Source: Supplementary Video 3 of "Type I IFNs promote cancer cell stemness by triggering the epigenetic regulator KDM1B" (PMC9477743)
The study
The authors treat cancer cell lines with type I interferons or chemotherapy drugs, study the stem-like cancer cells found afterwards, and compare their properties, including how immune cells respond to them, with those of the parental cells.

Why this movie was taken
It is a cropped detail of Supplementary Video 1, from the parental (unselected) condition. Mouse AT3 breast carcinoma cells and splenocytes (spleen immune cells) from C57Bl/6J mice, which are tissue-matched, were loaded into separate reservoirs of a microfluidic device joined by channels, 50,000 cancer cells and 2 million splenocytes. The device was filmed in an incubator. There is one grey transmitted-light panel; no fluorescent marker is visible and no labels identify the cells. The source recording took one picture every 2 min for up to 72 h; which part this 360-frame crop covers, and whether every picture was kept, is not stated. No clock or scale bar is seen.

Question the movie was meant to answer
How do splenocytes and parental AT3 cells behave towards each other over time, and does either cell type change?

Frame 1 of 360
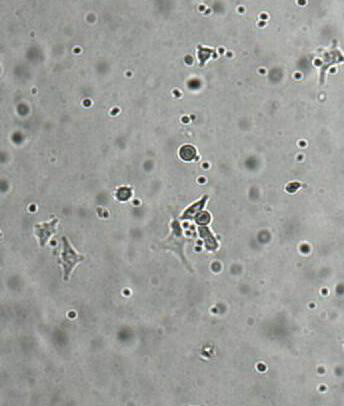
AT3 breast carcinoma cells share this chamber with splenocytes, a mix that normally contains B cells, T cells, NK cells and some myeloid cells. Both come from the C57Bl/6 background, so matched MHC should spare the cancer cells a graft-type rejection. Any attack would have to rely on T cells that recognise tumour antigens, on NK cells reading stress ligands or low MHC-I, or on phagocytes. Immune cells generally find targets by crawling, guided by chemokines or danger signals, and must touch them to kill. The experiment asks whether such contacts form, last and harm either partner.

With no labels, I am identifying cells by size and shape. The large, angular cells with tapering protrusions are probably AT3 cells, attached and spread, as healthy adherent carcinoma cells are. A few equally large cells are round, including one in the central group; they may be preparing to divide, poorly attached or dying. The many small, compact round cells are probably lymphocytes, some lying above or below the focal plane.

Several small cells already sit against cancer cells, with a tight handful lodged within the central group. One frame cannot tell recruitment from chance settling, and none of the spread cancer cells is clearly disintegrating.

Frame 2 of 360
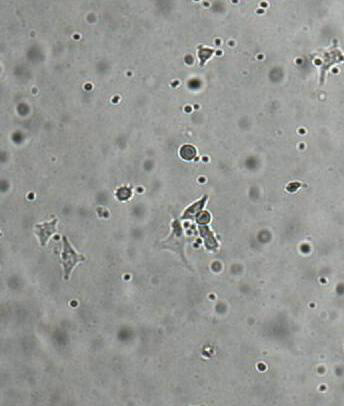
Most of the free lymphocytes are probably being carried by a slow flow or drift rather than crawling. Widely scattered small cells shift the same way by similar distances, close to the width of one rounded large cell, and mostly stay compact without an obvious leading edge. If frames are 2 min apart, that speed would be plausible for crawling T cells, but independent searching should scatter their directions. Residual flow between reservoirs or a slight tilt could move them together.

The exceptions report attachment. The spread AT3 cells and rounded large cells hold position, and the small cells lodged in the central group and on the upper-right AT3 cell largely stay with them. Adhesion molecules may hold these contacts, but simple trapping could too, and a few isolated small cells also stay put. One lymphocyte drifts closer to the large round cell above the central group, so new proximity can arise passively. The knobbly round cell keeps its rim of protrusions, possibly blebs, and no cancer cell has visibly died.

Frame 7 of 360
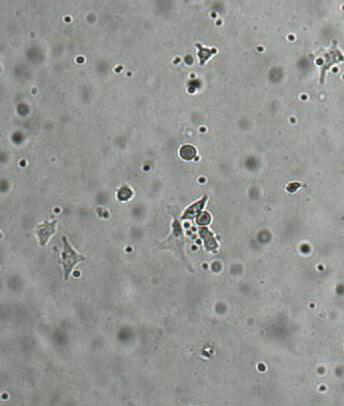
The common drift continues, and it now separates passing lymphocytes from held ones. Free small cells across the field move the same way, a bit under two large-cell widths in total, and paired ones turn as they go, which suits passive tumbling better than chemotaxis. Several pass cancer cells without stopping: the one beside the large round cell moves away, as does the neighbour of the knobbly cell. One slides along the edge of the small angular AT3 cell above the lower-left one, staying against it to about frame 6, then leaves by frame 7. That contact was real but brief, and the cancer cell stays spread.

A few resist the drift. A small dark knob at the corner of the upper triangular AT3 cell stays while its free neighbours leave; it may be a held lymphocyte or the cell's own swollen tip. The handful in the central group shuffles but remains. Adhesion, perhaps integrin-based, is likely, but nothing here shows target recognition or killing.

The knobbly cell loses most of its surface bumps, leaving a smoother outline. If these were blebs, its actomyosin cortex has probably pulled them back in, arguing against progressive apoptotic breakup so far. The spread AT3 cells remain intact.

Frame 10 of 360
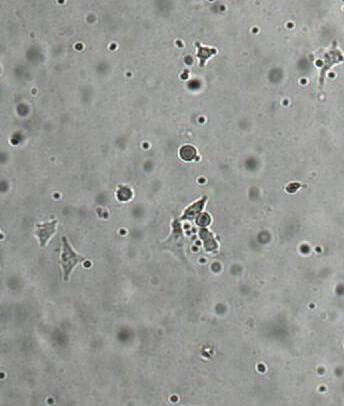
The drift still moves free lymphocytes about one large-cell width, but the one beside the lower-left elongated AT3 cell takes a different path. It goes around the tip of a protrusion, and its sideways movement runs against the slight sideways lean of the drift. It could be crawling along the cancer cell or rolling around an obstacle; its round, unpolarised shape doesn't favour active migration. Elsewhere, drift carries one small cell past the dark, out-of-focus body and against another, so pairing need not mean recognition.

The lymphocytes in the central group, and those on the upper triangular and upper-right AT3 cells, mostly stay, consistent with adhesion or trapping.

The AT3 cells remain active and intact. The left member of the central group appears to pull in its thin tail, probably by actomyosin contraction as adhesions release. The knobbly cell's bumps return, so the smoothing I described was temporary; renewed blebbing or ruffling is likely, and its fate remains open.

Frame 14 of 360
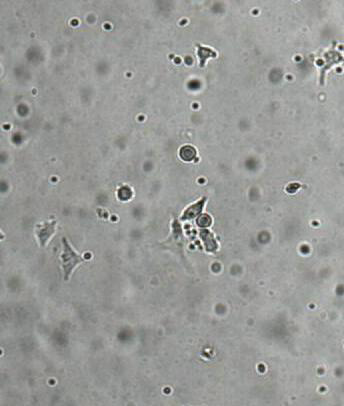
Drift is still doing most of the delivering, but it now adds a lymphocyte to the central group. The small cell just below that group rises steadily and comes to rest against the handful already lodged there, at a pace no faster than its free neighbours. Passive capture explains this as well as attraction does, and it shows how such clusters can grow without chemotaxis.

The lymphocyte at the protrusion of the lower-left AT3 cell barely moves for most of the interval and then edges upward, while many free cells travel much farther. A weak or transient adhesion is likely, though friction with the protrusion or the chamber floor could also slow it. Near the upper triangular AT3 cell, a small cell and its tiny companion pivot as they pass a defocused round cell, which suits rolling around an obstacle.

The AT3 cells remain intact, and the knobbly cell keeps its bumps. The central cell's faint tail is still visible, so the retraction I described was incomplete or reversible.

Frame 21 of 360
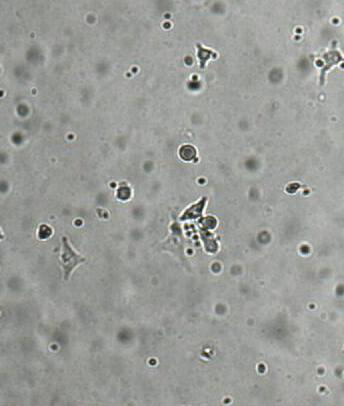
One spread AT3 cell has abruptly let go of its footholds. The small angular cell above the lower-left AT3 cell is fully spread in frame 14 and balled up in frame 15, while free lymphocytes take only their usual step, so a long recording gap is unlikely. It then stays round and dark. Rapid adhesion loss with cortical contraction is probable; entry into mitosis or early death could also cause rounding, though such suddenness is less typical of mitotic rounding. No lymphocyte touches it as it rounds, but one had slid along its edge over frames 2–6. A delayed effect of that brief contact cannot be excluded, although nothing shows one.

The lymphocyte held at the lower-left AT3 protrusion leaves with the drift, confirming a transient contact. Another reaches the knobbly cell and slides along its edge without stopping.

Within the central group, the round AT3 cell deforms and bulges sideways, suggesting active cortical remodelling. One lodged lymphocyte edges outward against the drift, through crawling or pushing by its neighbours; it stays close by.

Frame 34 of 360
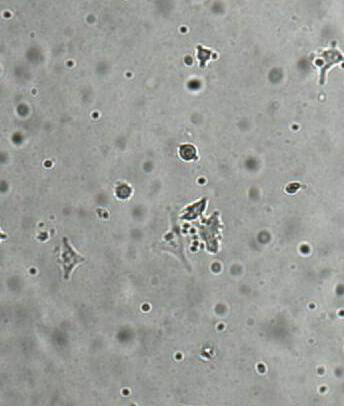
The AT3 cell that had abruptly rounded up above the lower-left cell is now breaking apart, making early death the best reading of that event. It holds together through frame 27, but at frame 28 it is a shrunken remnant ringed by small bodies, and it stays that way. Apoptotic fragmentation is probable, with lysis possible. No lymphocyte sat on it as it rounded or broke up; its only visible contact was a brief one more than twenty frames before. Intrinsic stress or detachment therefore fits at least as well as delayed killing.

The round AT3 cell and its lower neighbour in the central group change over the same few frames, losing their separate outlines to form one ragged, knobbly mass. Here lymphocytes are in contact, but the change could be blebbing injury or the round cell flattening onto its neighbour. The faint left AT3 cell spreads a clearer edge and long tail, so it is still adhering well.

The lymphocyte that had edged outward rejoins the lodged handful. Those beside the knobbly cell and the right-hand elongated cell leave, so contacts there remain transient.

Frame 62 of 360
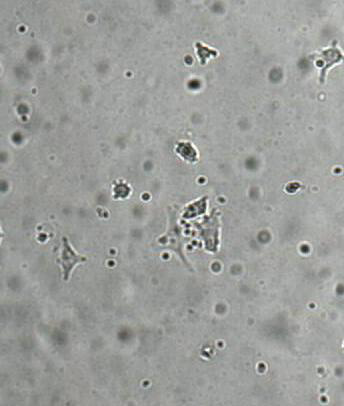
The round AT3 cell above the central group has begun an episode of vigorous cortical remodelling. It keeps a round body to about frame 39, bulges into several lobes by frame 48, then becomes angular and ends as a ragged oval. Blebbing followed by early spreading is likely, since it elongates without shrinking; early apoptosis remains possible, and no division is visible.

In the central group, the right-hand AT3 mass flattens into a paler sheet with a straighter outer edge. This supports spreading, making the injury I considered earlier less likely. The lodged lymphocytes reshuffle but stay, so prolonged contact has not visibly killed their neighbours.

Another lymphocyte stalls beneath the left AT3 cell beside its tail, suggesting capture, while one passes the group's right flank without stopping. Free cells still share one direction and drift about one large-cell width every 3–4 frames, much as before, so the flow has not clearly waned. The dead cell's remnants remain uncleared.

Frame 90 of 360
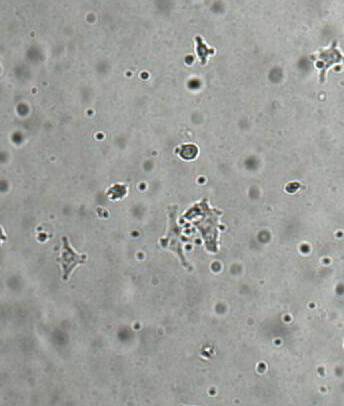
The round AT3 cell above the central group is not settling into a spread shape, so my earlier reading of early spreading looks wrong. It blebs hard through about frame 71, splits into lobes at frame 76, then rounds into a smooth, slightly smaller body with a small bump on its left. Apoptotic blebbing running down is plausible, but reabsorption of blebs by a surviving cell would look similar; no lymphocyte was clearly docked as the change began.

In the central group, the dark, spindle-shaped upper AT3 cell flattens between about frames 62 and 82 and its outline merges with the right-hand sheet. Spreading over or against its neighbour is likely, so this cell too is still adhering while the lymphocyte handful sits against it.

The knobbly cell briefly smooths by frame 71, then becomes a ragged oval from frame 81, so its actomyosin cortex is still remodelling. Two lymphocytes linger briefly on the pair of small bodies beside it, present since the start, then move on; one brushes the knobbly cell. The lymphocyte I called captured beside the left AT3 tail leaves after about frame 71, so that hold was temporary. Another slows along the group's right flank.

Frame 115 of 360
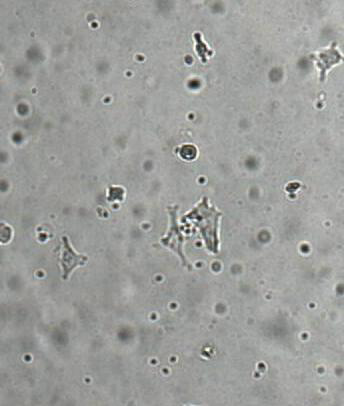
Another AT3 cell is crawling into view behind the dead cell's remnants. From about frame 100 it pushes a broad, smooth front sideways across the flow, advancing over half a large-cell width by frame 115. Drift cannot explain that direction, so actin-driven protrusion on new adhesions is likely; parental AT3 cells here can still migrate.

The knobbly cell is shifting from blebbing toward a compact, four-cornered shape, drawn inward by about frame 98 and developing short points from about frame 103. Corners like these suggest tension between small footholds, so renewed attachment is likely, though a shrinking dying cell could also become angular. A lymphocyte drifts up past the neighbouring pair of small bodies around frame 107, then stays at its lower edge. This contact followed the reshaping, so it cannot have triggered it.

Long contact again ends without visible harm: the lymphocytes on the upper-right AT3 cell are gone by about frame 107, leaving it spread and intact. The one at the central group's right flank also leaves. In that group, the AT3 cells sharpen their edges and extend points despite the persisting handful, supporting healthy spreading over injury. The round cell above stays smooth, so its blebbing has stopped, but survival and death remain indistinguishable.

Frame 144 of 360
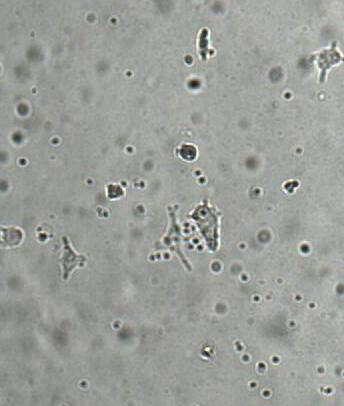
The central AT3 group is gathering more lymphocytes, mostly because drift delivers them and the group holds them. Several free cells rise with the general stream and stall beneath the left AT3 cell between frames 120 and 134; three remain in a row by frame 139 while others continue upward. One arriving from below also joins the lodged handful by about frame 120. Adhesion to the cancer cell or to each other probably retains them, though its protrusions may simply obstruct passage.

The right-hand AT3 mass draws in its upper lobe, the part contributed by the former spindle-shaped cell, from about frame 134, leaving a smoother, narrower body. Actomyosin contraction after local adhesion loss is likely. Lymphocytes fill the gap, but contact alone doesn't show they caused this, and the mass stays attached without fragmenting.

The upper AT3 cell also narrows into a dark rod, without obvious lymphocyte attack. The crawling AT3 cell at the far left keeps advancing, now more than one large-cell width into view, so cancer-cell migration continues beside these contractions. The knobbly cell loses its lower-edge lymphocyte and stays compact, weakening my reattachment reading; the round cell above the group is unchanged.

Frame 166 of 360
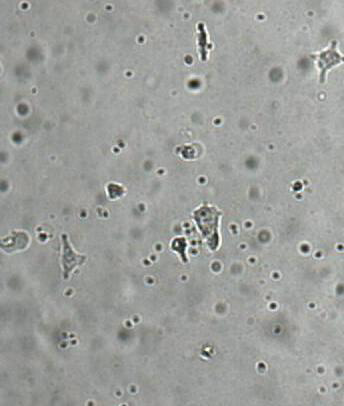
The left AT3 cell of the central group has abruptly lost its footholds. It is still spread with its long tail in frame 165, and in frame 166 it is a dark, compact body with a short stump. Failing adhesions and strong actomyosin contraction probably drive this. The AT3 cell that collapsed similarly earlier went on to fragment, so early death is likely, but this one is still whole. Unlike that cell, it had long-standing lymphocyte contacts, making killing possible. Yet the right-hand AT3 mass touches the same handful and stays attached, so intrinsic stress remains a good alternative.

The round AT3 cell above changes in the same single step: its dark contents shrink beside a pale blister. Membrane lifting from a failing cortex would explain this, tilting my undecided reading toward death, with no lymphocyte clearly docked. Two cells failing together hints at a shared trigger, but one coincidence cannot establish it. Free cells take a normal step between these frames, so a recording gap is unlikely.

The lymphocytes beneath the collapsed cell reshuffle but several stay nearby. Elsewhere, free cells still mostly drift past, the lower-left AT3 cell remains spread, and the far-left AT3 cell continues to crawl forward behind a broad front.

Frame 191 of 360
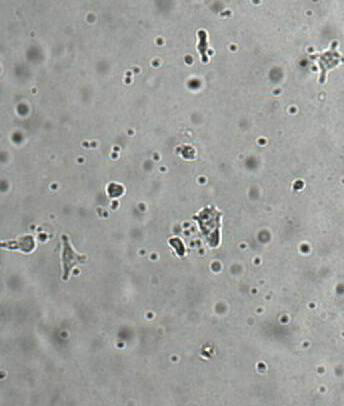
The collapsed left AT3 cell of the central group holds together instead of breaking up. It pulls in its stump by about frame 174 and remains a smooth, dark bean, whereas the earlier collapsed cell fragmented thirteen frames after rounding. Death is still possible, but a detached, contracted cell that has survived so far fits too. The lymphocytes beneath it no longer keep a stable row, so its lost protrusions probably did more of the holding than I suggested. The handful between it and the still-attached right-hand AT3 mass persists.

The far-left AT3 cell keeps crawling until its front reaches the older dead cell's remnants. From about frame 182 its broad body draws into a rounded head with a narrow tail, probably as actomyosin contracts faster than the rear lets go. A small cell squeezes past its front around frames 187–189.

The faster stream also carries several lymphocytes along the lower-left AT3 cell, mainly in frames 168–184; each contact is brief and it stays spread.

The round AT3 cell above the central group loses its blister by about frame 174, leaving a small granular body. Membrane rupture or collapse around a dying cell is likely, though reabsorption could look similar. The four-cornered cell rounds up, further weakening my reattachment reading. Small cells newly gather at the upper-right AT3 cell, which stays spread.

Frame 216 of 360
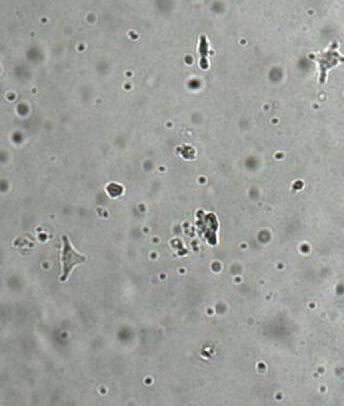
Cancer-cell loss is speeding up. The collapsed left AT3 cell of the central group stays whole through frame 195, then is a cluster of fragments by frame 198, so the survival I left open now looks wrong. The far-left AT3 cell follows faster: it stops crawling, keeps its tail through frame 200, is contracted and dark at frame 201, and turns into a pale, granular remnant between frames 206 and 207. Loss of adhesion, contraction and then apoptotic breakup or secondary lysis would explain both.

The right-hand AT3 mass roughens into lobes by about frame 199, then contracts sharply and darkens between frames 207 and 209. Blebbing and early death are likely, which weakens my use of its survival as evidence against killing. Lymphocytes sit beside the two central cells, so contact-dependent killing is possible there. The bodies beside the far-left cell are mainly remnants of the earlier dead cell; a lymphocyte only slipped past its front some ten frames before. Shared culture stress could also act. The lower-left AT3 cell stays spread.

Lymphocytes beneath the compact, angular cell move past it without stopping, and most of those gathered at the upper-right AT3 cell leave. The handful stays beside the fragments, with no visible engulfment.

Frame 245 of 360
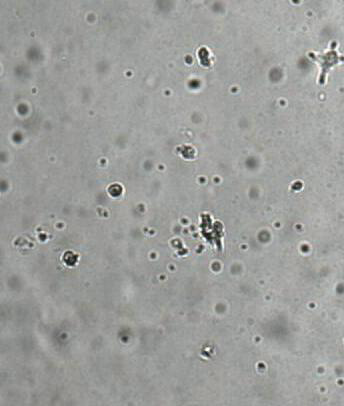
The lower-left AT3 cell now repeats the collapse seen in its neighbours. It stays fully spread through frame 239, is a dark, shortened spindle at frame 240 and a compact, lumpy ball by frame 242. Failing adhesions plus actomyosin contraction probably pull it in, and earlier collapses ended in fragmentation, so early death is likely, though it is still whole. A lymphocyte lingers in the gap beside it and touches its upper tip at frames 236–237, leaving just before the collapse, and several others had brushed it earlier. That keeps delayed or cumulative killing possible: in other solid-tumour cultures, successive T-cell contacts add sublethal damage (PMC8410835). Brief passing touches are common here, however, so intrinsic stress or soluble factors fit as well.

The flow itself is failing. Free lymphocytes slow together from about frame 224, nearly stop around frames 240–244, then hardly move; a shared slowdown is what fluid transport predicts.

In the central group, the right-hand AT3 mass goes from a knobbly clump to separate dark lobes with a trailing point, which suits continuing blebbing and apoptotic breakup. The lymphocyte handful persists beside it without visible engulfment. The upper rod-shaped cell shortens into a lobed oval. Only the upper-right AT3 cell remains clearly spread, on thin arms.

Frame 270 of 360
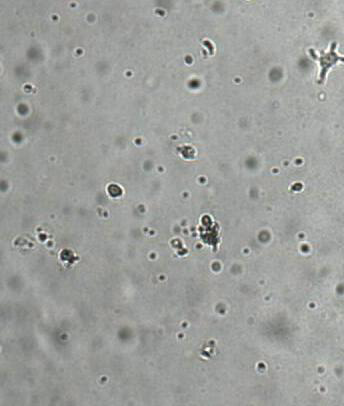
The upper, formerly rod-shaped AT3 cell completes the death sequence seen in its neighbours. It contracts into a smooth ball by about frame 253, holds through frame 265, then is a dark crescent with small bodies by frame 266. Apoptotic fragmentation is likely. A small cell sits close beside it throughout but shows no visible attack, so intrinsic failure fits at least as well as killing.

In the central group, the right-hand AT3 mass breaks from dark lobes into a bead-like cluster, supporting continued apoptotic breakup. The lower-left AT3 cell puts out knobs on one side, probably blebs, though an attached small cell could contribute; it hasn't fragmented.

Free lymphocytes now stream opposite to their early drift. They start back slowly after about frame 244 and accelerate together, passing one large-cell width every three frames by frame 254 and every one to two frames by frame 265. A shared reversal strongly favours fluid flow over chemotaxis. One brushes the compact, formerly angular cell without visible effect, and others pass the still-spread upper-right AT3 cell. The central handful resists the faster stream, so adhesion or entanglement holds it.

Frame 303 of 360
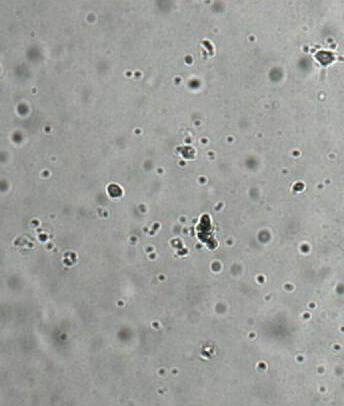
The last spread AT3 cell, at the upper right, is now losing its footholds, more gradually than most of its neighbours did. Its body squares off by about frame 278, its lower arm fades to a pale remnant by about frame 284, and it ends as a compact, angular body trailing thin threads, probably retraction fibres or remaining tethers. Streaming lymphocytes brush it from about frame 275, but the cluster along its upper side forms around frames 286–288, after contraction has begun; some of those bodies may be ends of its own withdrawn arms. The gathering therefore did not start the collapse, although brief earlier contacts and shared culture stress both remain possible causes.

The lower-left AT3 cell finishes dying: still dark at frame 291, it is a paler vesicular ball at frame 292 and a small cluster of bodies soon after, consistent with apoptotic breakup or lysis. The central AT3 mass condenses into a smoother, narrower clump, and its lymphocyte handful is thinning.

Lymphocytes also collect around the granular remnant above that group, mainly from frame 287, then spread around it. Because this body already looked dead, its visitors didn't cause its collapse; flow delivery with weak sticking is likely, though attraction to dying-cell signals is possible. No engulfment is visible.

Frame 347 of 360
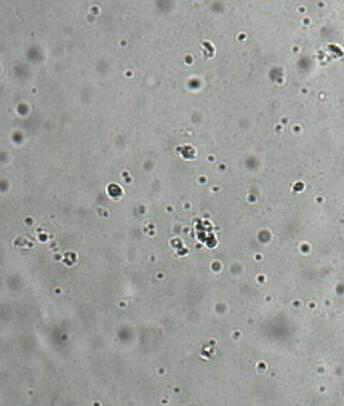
The upper-right AT3 cell completes the death sequence, leaving no spread cancer cell in this field. It rounds further, stays whole through frame 323, then at frame 324 is a dark crescent beside a cluster of small bodies, which suits apoptotic fragmentation or lysis. Small bodies, some probably lymphocytes, sat against it while it was contracting and up to its breakup, so contact killing is possible in the final step. They gathered only after contraction had started, however, and other AT3 cells collapsed in the same way with no more than passing touches, so shared culture stress or soluble factors remain strong alternatives.

The central AT3 mass holds its dark, narrow form through frame 338, then by frame 340 its upper lobe gives way to rounded, bead-like bodies. Further apoptotic breakup is likely, though lymphocytes settling on it could supply some beads. Only a few of its former handful of lymphocytes remain distinct beside it.

The lymphocytes around the granular remnant have mostly left by frame 347, favouring weak sticking over lasting recruitment. The compact, formerly angular cell alone keeps a whole, smooth outline, but that doesn't prove it is alive. Elsewhere, remains persist without visible engulfment.

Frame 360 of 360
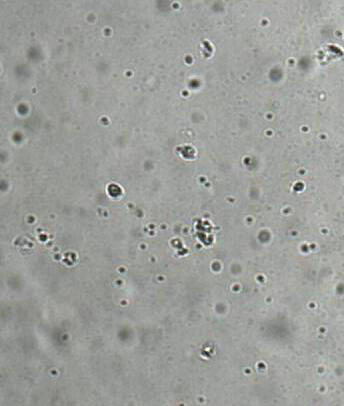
The dead AT3 remains are now almost static, except in the central mass, where the dark, round lower lobe gives way between frames 351 and 353 to smaller, paler-centred bodies. The rest of the clump and the few lymphocytes left beside it hold. Late apoptotic breakup or secondary lysis is likely, though a loosely attached body washing off would look similar.

Flow still brings lymphocytes into contact. One drifts onto a stationary small cell between the granular remnant and the central mass around frame 351, swings around it and stays, suggesting weak lymphocyte-to-lymphocyte sticking. Others pass the compact, smooth cell without stopping; it stays whole, its viability unknown.

Overall, every spread AT3 cell followed here contracted and most clearly fragmented, while most splenocytes drifted and touched them briefly. Some deaths followed lasting contact and others only brief touches, while one AT3 cell carried a lymphocyte for about a hundred frames without visible harm at the time. This movie alone cannot separate immune killing from culture stress. No engulfment was visible.

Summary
AT3 carcinoma cells hold to the floor through adhesions under actomyosin tension, and one visibly crawls. Splenocytes, probably mostly lymphocytes, reach them mainly by shared drift: steady at about one large-cell width per 3–4 frames to frame 110, about twice as fast by frames 170–220, nearly still at frames 240–244, then reversed and fast. Most passed or touched briefly, but a handful stayed lodged in the central group, thinning after about frame 300. Spread AT3 cells failed one at a time, several contracting within a single frame and breaking up after a variable delay:
- The cell above the lower-left one rounded at frame 15 and was fragments at frame 28.
- The central left cell collapsed at frame 166 and was fragments by frame 198.
- The far-left cell crawled in from about frame 100, advanced nearly two large-cell widths, collapsed at frame 201 and was a pale remnant at frame 207.
- The central right-hand mass, formed by several AT3 cells, roughened by frame 199, contracted at frames 207–209 and broke up in stages to frame 353.
- The upper cell narrowed by frame 144 and fragmented at frame 266.
- The lower-left cell collapsed at frame 240 and broke up from frame 292.
- The upper-right cell contracted gradually from about frame 278 and fragmented at frame 324.

No division or engulfment was visible.

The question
Partly answered. The cancer cells clearly change: every spread AT3 cell followed here lost its attachment, and most clearly fragmented (compare frames 1, 115, 245 and 360). Splenocytes showed no obvious shape change. Their contacts were mostly passive and brief, with lasting attachment at the central group. Some timing fits immune killing: the central cells died beside lodged lymphocytes, and the lower-left cell was touched repeatedly, the last time at frames 236–237. In other solid-tumour cultures, successive T-cell contacts can add up to a kill (PMC8410835). Against it, the first cell to die had only one visible touch (frames 2–6), the upper-right cell carried a lymphocyte for about 100 frames while staying spread and began contracting before lymphocytes clustered on it, and the central cells stayed attached for over 100 frames beside the handful. Without an AT3-only control or death and immune markers, directed recruitment and the killer remain unproven. The companion detail of the stem-like cancer cells shows the same one-way streaming but no spread cancer cell, so it cannot serve as that control.

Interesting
1. AT3 cells can collapse within one frame, yet fragmentation follows after roughly 6 to 50 frames. Caspase-cleaved ROCK1 drives forceful contraction in apoptosis (PMC8087448), so contraction may already mark commitment to death; alternatively, detachment is a separate, possibly reversible step. The sequence is clear; the mechanism is uncertain. Caspase and membrane-integrity reporters, with ROCK or caspase inhibitors, in AT3 cells alone and with splenocytes or their conditioned medium, would test it.

2. The central lymphocyte handful persists through faster and then reversed flow and its neighbours' collapse, thinning only late. This suggests real adhesion, perhaps partly between lymphocytes, though trapping by debris is possible (moderate confidence). Integrin blockade, controlled flow steps, and T, NK and myeloid labels would separate these.

3. The knobbly cell blebs, turns four-cornered by frame 115, then rounds and stays whole to frame 360 despite lymphocytes passing it. It could be a resistant or dormant survivor, or a dead, unfragmented cell (low confidence). A viability dye, then washing and replating to look for attachment and division, would tell.

4. The central left cell collapsed, and the round cell above it blistered, in the same step (frames 165–166). Chance is possible, but a common stress could synchronise them (low confidence). Timing deaths across the whole chamber, against flow and medium changes, would test for clustering.

